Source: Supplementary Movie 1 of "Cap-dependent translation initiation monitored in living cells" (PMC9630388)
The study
The authors put fluorescent tags on translation initiation factors and use fluorescence correlation spectroscopy and single-particle tracking in living cell lines and neurons to study how these factors bind the 5' cap of mRNA.

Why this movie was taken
Tracking single molecules was a second, independent way to check the spectroscopy measurements. Living NIH3T3 mouse fibroblasts express Halo-eIF4E (the cap-binding protein, magenta) and SNAPf-eIF4G (its partner in the eIF4F complex, green), recorded at the same time in the cytoplasm. Labelling is sparse so that single molecules appear as spots. The movie description gives the dyes as JF646 for eIF4E and JF549 for eIF4G; a figure legend swaps the dyes but keeps the colours. No drug treatment is stated. One merged panel. The related figure was acquired at 100 frames per second; the printed clock runs from 00:00:00 to 00:16:38, but its units are not explained and it may not show real time. Scale bar 8 µm.

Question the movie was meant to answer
How do single molecules of the two factors move in the cytoplasm, and how do their movements compare?

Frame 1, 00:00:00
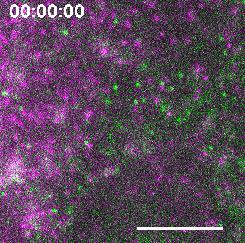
These are translation initiation factors in the cytoplasm of a living NIH3T3 fibroblast. eIF4E is a small protein that grips the 5' cap of mRNA, and eIF4G is a large scaffold that binds eIF4E and, with the helicase eIF4A, forms eIF4F, which helps recruit the small ribosomal subunit. From other work, 4E-BPs compete with eIF4G for eIF4E, so each factor can be free, in a partial complex or on mRNA. Motion helps separate these states: free eIF4E should diffuse fast, whereas mRNA-bound factors should take on the slow movement of the mRNP. The experiment compares these movements in cells with no stated drug treatment.

Both factors are already dispersed as separate puncta, probably mostly single molecules. Molecules slow enough to stay compact during an exposure are favoured; faster ones probably add to the haze, along with out-of-focus molecules. eIF4E haze is denser on one side, perhaps where the cell is thicker. A rounded area about 10 µm wide holds diffuse eIF4E but almost no compact eIF4G. It is probably the nucleus, since eIF4E is found in both nucleus and cytoplasm [PMC10435865], though a region outside the focal plane could look similar.

Few spots coincide. At the border of the eIF4E-rich cytoplasm one eIF4G sits about 0.4 µm from an eIF4E, too far for a direct complex. Sparse labelling hides most partners, so separation does not show that they are unbound, and a still frame cannot reveal mobility.

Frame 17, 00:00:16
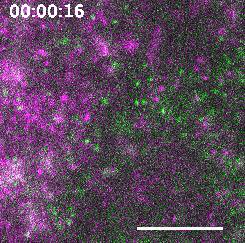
Both factors include molecules that barely move alongside others that roam, as expected if each exchanges between slow and fast states. An eIF4E spot inside the eIF4E-rich cytoplasm keeps within roughly 0.2 µm, and several eIF4G spots, including a close pair, also hold near their starting places. These are probably factors riding on large mRNPs or otherwise tethered, though tracking alone does not identify the partner. Another eIF4G spot, if it is the same molecule throughout, drifts about 0.8 µm, mostly in the middle of the interval, so eIF4G is not uniformly immobile. eIF4E also appears as broad blurs and a faint streak by the end, perhaps fast or out-of-focus molecules smeared during exposure.

The close eIF4E–eIF4G pair noted earlier stays side by side about 0.4 µm apart, with each member almost stationary. They are therefore two tethered neighbours, perhaps on one large assembly, rather than molecules in passing or a travelling eIF4F. eIF4G is the more dependable of the two populations: a bright eIF4G spot is found again within 0.2 µm two frames later about 55% of the time, against about 30% for eIF4E. Absolute speeds depend on the uncertain clock.

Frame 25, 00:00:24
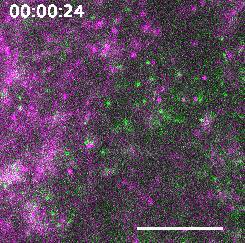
Each factor still divides into near-stationary and mobile molecules, so the same tethered molecules can now be followed longer. One eIF4E on the eIF4G-rich side stays within about 0.1 µm, as does an eIF4G spot nearby; the slow eIF4E inside the eIF4E-rich cytoplasm also holds its place. Similar confinement of both factors fits binding to slow mRNPs, without proving it.

Other molecules move more. One eIF4G spot waits, then shifts about 0.7 µm in the second half. Near the earlier eIF4E streak, a curved streak appears midway, followed by compact eIF4E spots, perhaps a fast molecule slowing or being captured; different molecules entering focus would look alike.

The eIF4E–eIF4G pair at the border persists as two fixed neighbours about 0.5 µm apart. eIF4E flickers beside eIF4G but does not arrive or approach, so nothing here shows an encounter or complex formation. The clock advances one unit per frame; at 100 frames per second, this interval would last only 80 ms.

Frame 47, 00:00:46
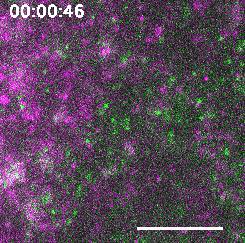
Both factors keep a slow population while other molecules move or disappear around it. Deep in the eIF4E-rich cytoplasm, one eIF4E stays within about 0.2 µm throughout. Nearby, the lower eIF4G of a close pair is similarly confined while its partner fades and flickers, probably through blinking or defocus. At the border of this region, another eIF4G strays only about 0.3 µm. This shared confinement still fits mRNP binding.

The fixed eIF4E–eIF4G pair also remains. eIF4E stays within about 0.1 µm and is seen in nearly every view, while the eIF4G signal blinks and lies about 0.4 µm away. Two independently tethered neighbours explain this better than binding and release.

Closer to the eIF4E streaks, a compact eIF4E source sits on a broad two-channel patch. It has held one position since the first frame, so it is not a streaking molecule caught in place; one tethered molecule or a few together could produce it. Similar two-channel patches persist in the eIF4E-rich region. They could be autofluorescent organelles or crowded cytoplasm, so their overlap is poor evidence for eIF4F.

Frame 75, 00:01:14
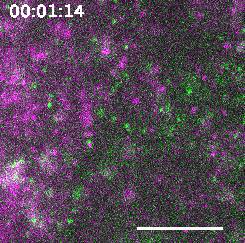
Slow states of both factors now outlast many changes around them. On the eIF4G-rich side, the confined eIF4E stays within about 0.2 µm, though dimmer by the end. In the eIF4E-rich cytoplasm, an eIF4G appears early and then drifts only about 0.3 µm, as if captured by a slow mRNP, though it may simply have entered focus or left a dark state. The lower eIF4G of the former pair and the deep eIF4E each hold position, then vanish; release, defocus and bleaching remain possible.

At the border, eIF4G seems to shift about 0.7 µm, but both positions are occupied together before one fades, so this is more likely two neighbouring molecules than one hop.

The fixed eIF4E–eIF4G pair keeps both members at about 0.3 µm, with eIF4E visible in almost every view. Their blurred edges touch, which gives partial overlap without any change in position. They could share a large mRNP or another slow structure, but the distance still exceeds that of a direct eIF4F contact.

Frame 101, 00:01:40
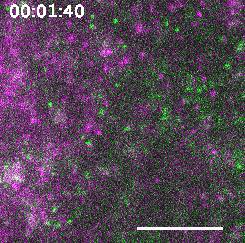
Tethered eIF4G molecules appear to drop out and return in place, so blinking or brief defocus explains some of the losses better than release does. In the eIF4E-rich cytoplasm, one eIF4G disappears momentarily, then reappears within about 0.1 µm and holds there to the end. A neighbour to one side dims and rebrightens, equally confined, before being lost. A third eIF4G drifts roughly 0.5 µm away before fading. Two of these are visible together, about 1 µm apart, so they are separate molecules, probably on independent mRNPs or other tethers.

eIF4E seems more varied. On the eIF4G-rich side, the confined molecule remains near its site, but deeper eIF4E signal wanders over about 0.7 µm and briefly elongates, as expected if a mobile molecule is smeared during exposure or several pass through.

The fixed pair at the border stays side by side, still about 0.3 µm apart at the end. From the opening frame to here neither member has wandered away, so they are probably held by the same structure or by close neighbours. Their constant offset argues against repeated encounters between free molecules.

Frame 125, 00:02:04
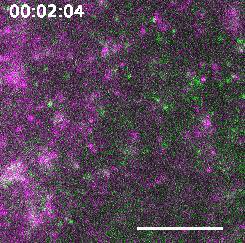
Some eIF4G molecules stay tethered while the surrounding population turns over. In the eIF4E-rich cytoplasm, the steadiest eIF4G stays within about 0.1 µm throughout. A free protein would not be expected to hold so still, so it is probably bound to a large mRNP or another slow structure. A dimmer, broader eIF4G about 5 µm away is almost as confined. Two more eIF4G sites nearby, roughly 1.8 µm apart, fade and brighten again within about 0.1 µm, strengthening the case for blinking or brief defocus, although a new molecule could occupy the same site.

eIF4E also has slow molecules: on the eIF4G-rich side, one remains within about 0.1 µm over the second half. Elsewhere its spots are more transient. The steadiest eIF4G looks more two-channel at the end, but one such moment within dense eIF4E haze may be chance overlap. A neighbouring two-channel patch persists while its eIF4E contribution varies, so mobile eIF4E may be passing over a fixed structure. No pair clearly travels together, so a moving eIF4F complex remains unproven.

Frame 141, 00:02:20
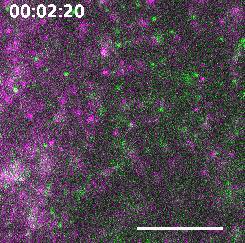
Tethering of eIF4G is site-specific and finite. The steadiest eIF4G is lost early and does not return in the sampled views, so its momentary two-channel look cannot be tested for joint movement; release, defocus or bleaching could explain the loss. A neighbouring eIF4G persists within about 0.2 µm and ends compact and brighter, and another about 1.9 µm away remains dim but equally confined. Independent binding to slow mRNPs remains plausible for both.

eIF4E also holds fixed positions. Inside the eIF4E-rich cytoplasm, one remains within about 0.4 µm, while on the eIF4G-rich side another disappears, then returns within about 0.1 µm. Blinking, brief defocus or rebinding at one site would all look like this.

One dense eIF4E haze thins late in the interval, whereas a two-channel patch deeper in that cytoplasm persists. The first is therefore probably a changing pool of mobile or out-of-focus eIF4E, the second a more fixed structure.

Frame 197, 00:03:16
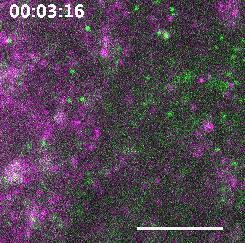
A slowly moving eIF4G need not sit on a fixed anchor: its carrier can move too. In the eIF4E-rich cytoplasm, the eIF4G that was nearly still earlier holds its place at first, then drifts about 0.5 µm late in the interval while staying compact, and settles again. A large mRNP shifting within a crowded cytoplasm would probably produce this, though brief release and recapture is possible. Its dim neighbour stays within about 0.1 µm, brightens, then is lost.

Several eIF4G molecules appear late, and one near the cell region with densest eIF4E shifts about 0.6 µm before holding still. It ends about 0.4 µm from an eIF4E spot, without evidence of shared travel.

On the eIF4G-rich side, elongated eIF4G signal ends as two neighbouring spots, so two nearby molecules may explain it better than one smeared by motion. The long-confined eIF4E there still occupies its site, while other eIF4E spots turn over.

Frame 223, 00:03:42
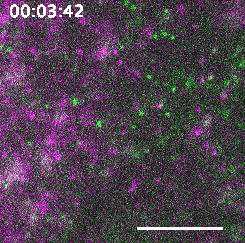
In the eIF4E-rich cytoplasm, neighbouring eIF4G molecules experience quite different degrees of tethering, so their slow state is probably a spectrum set by what each is bound to. One eIF4G creeps only about 0.3 µm while dimming, and another appears midway and then stays within about 0.1 µm. Less than 3 µm away, a third signal wanders by up to about 0.7 µm yet stays compact, as a small or loosely held mRNP might, although exchange between nearby molecules could mimic this. An elongated eIF4G arrives late and shifts about 0.6 µm, perhaps a fast molecule slowing or one entering focus.

At the border, eIF4G keeps occupying a zone about 1.6 µm wide, seen as two or three changing spots, suggesting several binding sites close together.

Broad eIF4E signal on the eIF4G-rich side shifts about 1 µm and changes shape, probably through turnover among several molecules. No eIF4E clearly accompanies the tracked eIF4G molecules, but sparse labelling would hide most partners.

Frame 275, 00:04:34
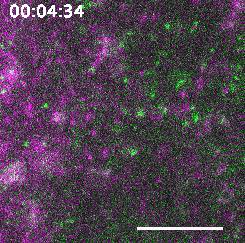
Stable tethering and rapid turnover occur side by side. In the eIF4E-rich cytoplasm, one eIF4G stays within about 0.2 µm throughout, so it is probably held on a large mRNP or another slow structure. A second drifts about 0.4 µm, with a gap in which it cannot be followed. A brighter neighbour shifts roughly 0.9 µm within the first ten frames, pauses and is then lost, as a loosely held or released molecule might be, although a second nearby eIF4G makes its identity uncertain.

Midway, an eIF4G partly overlaps an eIF4E for several frames, then appears on eIF4E's other side and is lost, while eIF4E barely moves. If these are the same molecules, they did not travel together, which favours a chance pass over a stable eIF4F complex.

At the two-channel patch, the compact eIF4E source has kept one position within about 0.1 µm since the opening frame, and a second eIF4E, a little over 1 µm away, now accompanies it. The eIF4E streak about 3 µm long that crosses this area at the end is therefore separate from the fixed sources. If the exposure is near 10 ms, it exceeds typical protein diffusion, so several fast molecules probably contribute.

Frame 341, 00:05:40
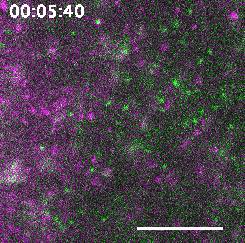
Both factors keep tethered molecules in the eIF4E-rich cytoplasm, and here some eIF4E is as durable as eIF4G. One eIF4E stays within about 0.3 µm throughout, and an eIF4G roughly 4 µm away is even steadier until it is lost midway. Binding to large mRNPs would probably explain both.

Between them, eIF4G and eIF4E appear crowded together early, within about 0.5 µm of one another. The eIF4E spots are soon gone, while one eIF4G keeps its site to the end and another drifts about 0.9 µm before disappearing. That favours eIF4E visiting briefly, though darkening or defocus would look the same.

Two other eIF4G molecules look paler at the end, but eIF4E at their positions is no stronger than the surrounding haze when followed over time, so there is no support for eIF4E joining them.

The eIF4E streak has gone within a few frames while the fixed eIF4E sources at the two-channel patch remain. The older one, held in place since the start, disappears abruptly as the interval ends, leaving its neighbour and the patch. Bleaching or release of one or a few tethered molecules would fit; a patch filled by passing molecules would not switch off this way.

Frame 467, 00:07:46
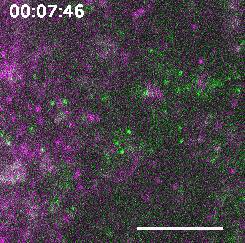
EIF4G is now collecting as stationary molecules along the rounded area that compact eIF4G avoids. Where the border of the eIF4E-rich cytoplasm meets this edge, two eIF4G molecules settle and then barely move, and late in the interval another is switched on further along the edge and holds still. If the area is the nucleus, perinuclear ER or other dense structures could anchor mRNPs carrying eIF4G; a dye leaving a dark state would also look like an arrival.

One eIF4G in the eIF4E-rich cytoplasm outlasts most of its surroundings, staying within about 0.4 µm and still there, dim, at the end. Its occasional two-channel look coincides with eIF4E above the local haze in fewer than one view in ten, so passing eIF4E is likelier than a stable partner. The other two-channel eIF4G gives way to an eIF4G-dominated spot about 0.9 µm off, perhaps a different molecule.

eIF4E shows a comparable slow state: one molecule stays within about 0.1 µm over several late views. A 1.5 µm eIF4E streak in the densest region lasts only one view, suggesting fast, smeared movement. Two eIF4G molecules arrive late beside a fixed two-channel patch, whose constancy still favours a stable structure over single eIF4F complexes.

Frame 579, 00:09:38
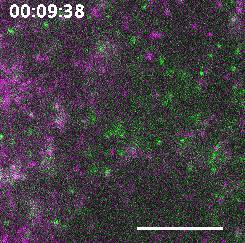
EIF4G shows two kinds of slow state here. Along the edge of the rounded area, one molecule holds within about 0.1 µm throughout, and a second appears abruptly about 2 µm away and is equally still. At 100 frames per second they stay put for about a second, whereas β-actin mRNA diffusing at 0.1–0.4 µm²/s [PMC4764586] would wander more than half a micrometre. Anchored mRNPs or another fixed support are therefore likelier than freely diffusing ones.

In the eIF4E-rich cytoplasm, by contrast, the long-lived eIF4G rebrightens and drifts about 0.8 µm in roughly one direction while staying compact, as a large mRNP carried or shifting within crowded cytoplasm might. A nearby eIF4E stays within about 0.3 µm, so the two were not travelling together.

Beside the fixed two-channel patch, the eIF4G pair fades early and an eIF4E appears between their former sites, holding within about 0.3 µm before it too is lost. The gap of about 0.6 µm argues against a simple handover.

On the eIF4G-rich side, one eIF4E holds its site within about 0.2 µm while eIF4G neighbours come and go 0.5–0.8 µm away. Neither factor yet gives a clear co-moving pair.

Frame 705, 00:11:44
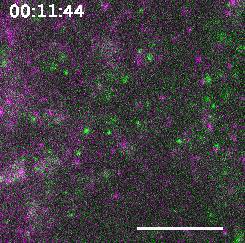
Tethered eIF4G again spans very different degrees of confinement. At the edge of the rounded area, on the eIF4G-rich side, one molecule stays within about 0.3 µm throughout the interval, while its equally still neighbour about 2 µm away dims and is lost. A free mRNP would be expected to drift over this time, so these are probably anchored. In the eIF4E-rich cytoplasm, a diffuse eIF4G signal sharpens early, creeps about 0.5 µm, then appears about 1 µm further on by a later view and settles within about 0.3 µm. That could be a loosely held mRNP shifting, or release followed by recapture, though a second molecule taking over is equally possible.

The recurrent site on the eIF4G-rich side proves to be a fixed pair. eIF4E and eIF4G each keep their own position, about 0.4 µm apart, and both are visible together in most views. Their blurred images touch, but the gap is too large for direct binding, so two factors on one large mRNP cluster or on adjacent mRNPs fit better than eIF4F forming and dissociating. The broad two-channel patches remain fixed while single molecules turn over around them.

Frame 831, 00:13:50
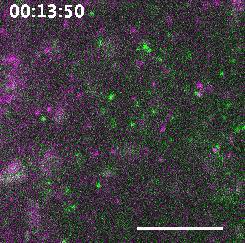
Both factors are retained at the same few places, probably because slow mRNPs cluster there or share a support. On the eIF4G-rich side, eIF4E and eIF4G remain a fixed pair, each confined to about 0.2 µm and separated by about 0.5 µm. Seen together in more than half the views, they are lasting neighbours rather than repeated arrivals, and the gap argues against one eIF4F complex.

Nearby, another eIF4E holds within about 0.4 µm except for one view. One eIF4G sits beside it at first; later eIF4G lies on another side, 0.5–0.8 µm away. Those distances also suggest neighbouring mRNPs.

eIF4G turns over at its anchoring sites. One molecule appears abruptly near the middle of the eIF4G-rich cytoplasm and then stays within about 0.1 µm, while the longest-held eIF4G at the edge of the rounded area disappears abruptly. Capture and release would look like this, but so would a single dye switching on and bleaching.

Deeper in the cell, one to three eIF4G spots keep changing within a zone about 1 µm wide, so turnover among adjacent sites explains this better than one hopping molecule. An eIF4E streak about 1.7 µm long, seen only at the end, probably marks fast eIF4E.

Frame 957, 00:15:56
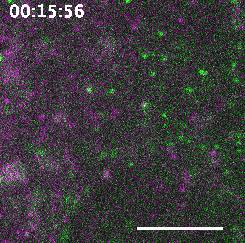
At the border of the eIF4E-rich cytoplasm, eIF4G again behaves as a tethered scaffold. One molecule starts dim, brightens and stays within about 0.3 µm until it is lost by the end. About 2 µm away, eIF4G signal recurs within about 0.7 µm. Binding to separate slow mRNPs would probably explain both.

Deeper in that cytoplasm, an eIF4G and an eIF4E stay neighbours over some 60 frames, mostly 0.5–0.7 µm apart. eIF4E stays within about 0.3 µm while eIF4G works its way around it, shifting about 1 µm in all, and both compact spots vanish at nearly the same time. The prolonged company suggests a shared cluster or neighbouring mRNPs, but a rigid eIF4F complex would not let one partner circle the other. Joint defocus could explain the shared loss.

On the eIF4G-rich side, the fixed eIF4E–eIF4G pair is intact throughout. Both molecules are usually visible, now slightly more than 0.5 µm apart, and apparent alternation between them is flicker. This supports two tethered neighbours more than one complex. The eIF4E streak is gone by the next view, consistent with brief, fast passage. Two new two-channel spots appear at the end, too late to test joint travel.

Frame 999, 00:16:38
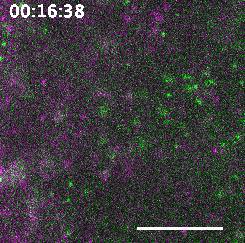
EIF4G ends the movie with clear tethering. In the eIF4E-rich cytoplasm, one molecule stays within about 0.1 µm throughout, and another about 1.5 µm away does the same after appearing early, probably both on large mRNPs or other slow structures. A third site is less simple: its spot elongates, then resolves into two about 0.8 µm apart before both vanish, so neighbours can mimic one moving molecule.

The two new two-channel spots do not last. One is followed by eIF4G-dominated signal about 0.9 µm away, the other by a loose mixture, so neither shows a travelling eIF4F.

On the eIF4G-rich side, the fixed pair stays about 0.6 µm apart, joined at times by another eIF4E, until its eIF4G is lost near the end while eIF4E remains. They have been neighbours rather than one eIF4F complex. eIF4G is still the more reliably retained factor: about half of its bright spots are found again within 0.2 µm two frames later, against roughly a quarter of eIF4E's. That fits a larger share of eIF4G in slow states, although dye blinking and bleaching could widen the difference.

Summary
EIF4E binds the mRNA cap and eIF4G, a large scaffold, binds eIF4E within eIF4F. Each factor's movement should therefore depend on whether it is free, in a partial complex or on a slow mRNP. From the start (00:00:00), both are dispersed as separate puncta, but compact eIF4G is missing from a rounded area, probably the nucleus, where diffuse eIF4E remains. By 00:00:16, each factor has near-stationary and mobile members, and this mixture persists. Some eIF4G stays within about 0.1 µm (00:02:04, 00:09:38), while other compact eIF4G drifts 0.5–0.8 µm (00:03:16, 00:09:38), probably on moving or loosely held mRNPs. eIF4E also has confined molecules (00:05:40), plus brief streaks that probably mark faster ones (00:07:46, 00:13:50).

Some eIF4E and eIF4G sit side by side for long periods, 0.3–0.6 µm apart (00:00:00–00:01:40, 00:11:44–00:16:38), but no pair travels together as one complex. By the end, detected eIF4E spots have fallen to about a quarter and eIF4G spots to less than half, probably because of bleaching rather than a change in translation. If each clock unit is one frame at 100 frames per second, the movie lasts about 10 s.

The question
The movie answers this in part. Both factors include slow, confined molecules and more mobile or short-lived ones, but they differ in how often they are retained. At matched contrast, about 52% of bright eIF4G spots are found again within 0.2 µm two frames later, against about 30% for eIF4E. The order is the same in every interval, although the gap narrows for the brightest spots. Once a molecule can be tracked, its steps are similar for both factors: at 100 frames per second they would correspond to roughly 0.1 µm²/s, within the range measured for β-actin mRNA, 0.1–0.4 µm²/s [PMC4764586], although linking only short steps biases this low. So the slow states look alike and fit mRNP binding, while a larger share of eIF4E probably moves too fast to follow. Dye differences, blinking, haze and defocus could contribute. Diffusion coefficients and bound fractions need a confirmed time base and dye-swapped controls. Joint movement as eIF4F is not shown: over long eIF4G tracks, eIF4E at the same position hardly exceeds the haze, but sparse labelling would hide most partners.

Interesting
First, eIF4E and eIF4G form lasting neighbour pairs, one at the border of the eIF4E-rich cytoplasm until about 00:01:40 and one on the eIF4G-rich side from about 00:09:38 to the end. I am confident that each pair stays fixed and too far apart for direct contact, but not of the cause. An mRNP cluster or local translation site is possible. Labelling mRNA and nascent peptides, and comparing with randomised positions, would test it.

Second, several eIF4G molecules settle along the edge of the rounded area from about 00:06:10 and hold nearly still, some for more than 150 frames. This suggests anchoring, perhaps at perinuclear ER. I am confident of their stillness, less of the identity of the edge; nuclear and ER markers, with and without puromycin, would help.

Third, broad two-channel patches keep their places from 00:00:00 to 00:16:38 while spots turn over. They could be autofluorescent organelles, dye aggregates or crowded cytoplasm. Unlabelled and dye-only controls should come first, followed by lysosome and stress-granule or P-body markers.

